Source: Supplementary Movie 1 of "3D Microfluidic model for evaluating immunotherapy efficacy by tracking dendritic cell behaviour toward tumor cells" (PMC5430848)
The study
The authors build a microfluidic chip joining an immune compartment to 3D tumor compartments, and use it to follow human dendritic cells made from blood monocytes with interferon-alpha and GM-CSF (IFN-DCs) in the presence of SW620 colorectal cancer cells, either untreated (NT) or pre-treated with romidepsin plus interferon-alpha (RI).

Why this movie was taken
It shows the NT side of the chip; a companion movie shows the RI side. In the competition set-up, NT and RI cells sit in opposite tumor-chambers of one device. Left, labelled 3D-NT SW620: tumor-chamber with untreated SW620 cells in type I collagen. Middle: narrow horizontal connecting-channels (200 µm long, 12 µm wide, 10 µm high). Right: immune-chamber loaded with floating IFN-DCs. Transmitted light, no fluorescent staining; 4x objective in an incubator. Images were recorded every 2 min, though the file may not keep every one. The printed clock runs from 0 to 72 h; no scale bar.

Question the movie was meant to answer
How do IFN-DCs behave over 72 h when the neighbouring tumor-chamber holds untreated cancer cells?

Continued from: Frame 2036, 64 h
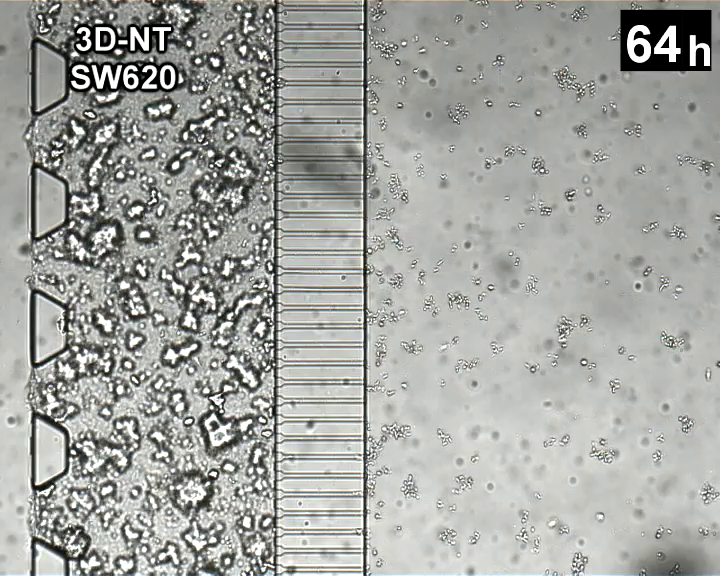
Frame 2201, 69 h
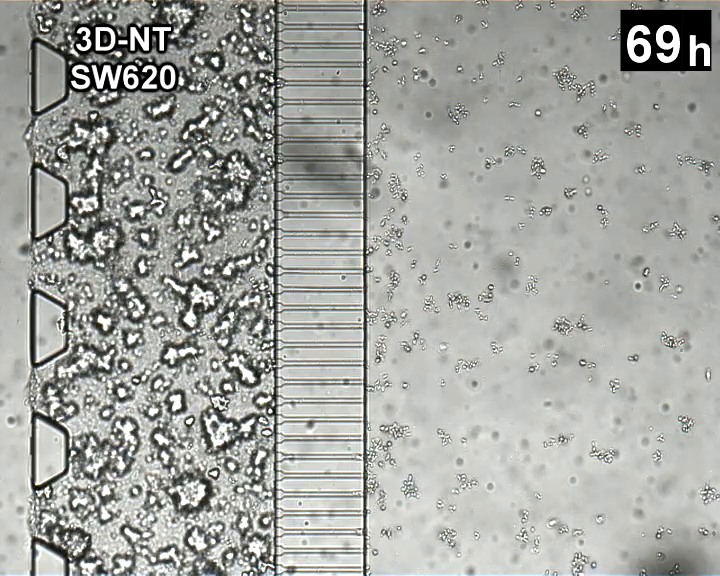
The SW620 cells are still pulling their network into new shapes, with some cords joining as others loosen. In mid-gel, an arm that lay next to a branched group becomes continuous with it by about 67 h and stays joined. Beside one post, an island bends into a C-shape, and the compact block near the channels fills much of its inner gap. In contrast, the slanting cord near the channels looks more broken, so the stable joining I noted at 64 h was temporary. Contractile tension on cell-cell contacts probably drives both outcomes.

One crisp-edged cell or small group extends branched processes by about 68-69 h, while another retracts an extension. These look like living, protrusive cells that stay anchored; their identity remains open.

The IFN-DCs mostly hold their places. Deep in the chamber, an upright clump rearranges crosswise and a compact one draws into a short chain, so some local motility persists at 69 h. The channel-side wall reaches its densest lining so far, a little over three times the deep chamber, and cells jostle in two mouths. None visibly crosses, so crowding at the wall does not by itself carry IFN-DCs into the gel at this stage.

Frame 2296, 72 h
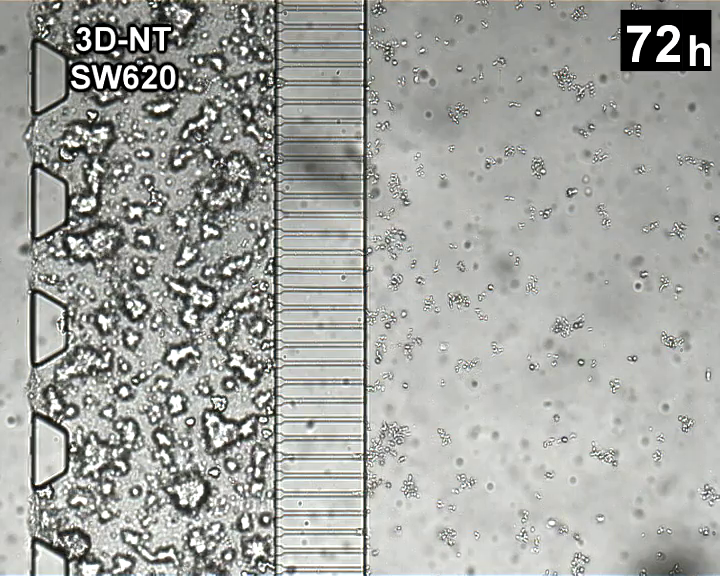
The IFN-DCs still remodel local contacts at 72 h, most visibly along the channel-side wall. There, a small clump has become a larger, denser group reaching the wall, and another loose group farther along it has rounded up. Reversible adhesion, with nearby cells joining, probably explains this, although attraction toward the tumor side may add to it. After about 71.5 h one IFN-DC squeezes into a channel from the wall and gets about 30 µm in before the recording ends, so entry is still possible. Most clumps deeper in the chamber keep their places, so the population is not draining toward the tumor.

The SW620 cells continue to remodel their islands: beside one post the C-shape closes into a wedge, while beside another a curved island breaks into irregular groups. The compact block near the channels persists with its arm. In mid-gel, the cell or group with branched processes retracts them, so that protrusion was temporary.

No IFN-DC completes a crossing in these last hours. Over 72 h a minority crossed, nearly all in the first 40 h, while most clustered in their chamber and along the wall; whether treatment changes this needs the RI side.

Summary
Soluble factors can diffuse between the chambers, but IFN-DCs must deform and crawl through narrow channels to reach the tumor, and a minority do. At 0 h both populations are mostly round and dispersed. The IFN-DCs first drift, probably passively. From 2–3 h single cells run the 200 µm channels toward the gel, mostly in 30–90 min. At least 27 cross, and probably about fifty: most before 10 h, fewer to 27 h, only a handful from 28 to 39 h, one just after 50 h, then none completely. The rest gather into chains and clumps by 7–10 h, and their turnover slows gradually until about 35–42 h; most deep clumps then keep their places. IFN-DCs also accumulate along the channel-side wall, to about twice the density of the deep chamber by 19 h and three times from about 60 h.

The SW620 cells change more slowly. Singles and pairs become branching cords by 27 h, and from 35 h these consolidate into thicker islands with clearer collagen between them. Adhesion, contraction and probably proliferation contribute. Some islands loosen again, so the pattern is remodelled to 72 h.

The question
Facing untreated cancer cells, most IFN-DCs cluster and stay in their chamber, some line the wall, and a minority cross early. The movie answers this partly. The clearest support is the channel runs at 3–5, 15.5–16, 31.5–33, 37–39 and 50 h, and the wall, bare at 0 h but crowded by 19 h and more so by 69 h. Nearly all full runs go toward the tumor, so there is a bias, but attraction, trapping at the edge and weak flow are not separated. Cells are lost to view once in the gel, so invasion depth is unknown. In the companion RI movie the channels are far more crowded for the whole period, by about ten to fifty times, and cells occupy them throughout. That fits stronger recruitment by treated cells, although IFN-DCs already lined that wall at 0 h, so the two sides did not start equal.

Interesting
First, crossing fades while cells keep collecting at the wall. IFN-DCs may lose motility or adhere more firmly, early leavers may be a more migratory subset, or the gradient may flatten. Some wait hours in a channel mouth before going through, which suggests that entry is the hard step. I am confident of the timing, not the cause. Nuclear labelling with tracking, a viability dye, CD18 blockade and an empty-gel control would separate these.

Second, SW620 islands gather, join and split as collagen clears around them. This could mean contractile tension competing with cell–cell adhesion, though growth could also thicken islands. I am fairly confident of the remodelling, less of the mechanism. Collagen reflection imaging, ROCK or E-cadherin inhibition and a division reporter would separate these.

Third, crisp-edged cells among the islands, clear from 54 h but faintly outlined earlier, keep their places while changing outline; one extends and retracts branched processes around 68–72 h. They could be SW620 cells spread on the chamber floor, or IFN-DCs that crossed and settled. Confidence in their identity is low. Confocal stacks with CD45 and EpCAM staining would resolve it.

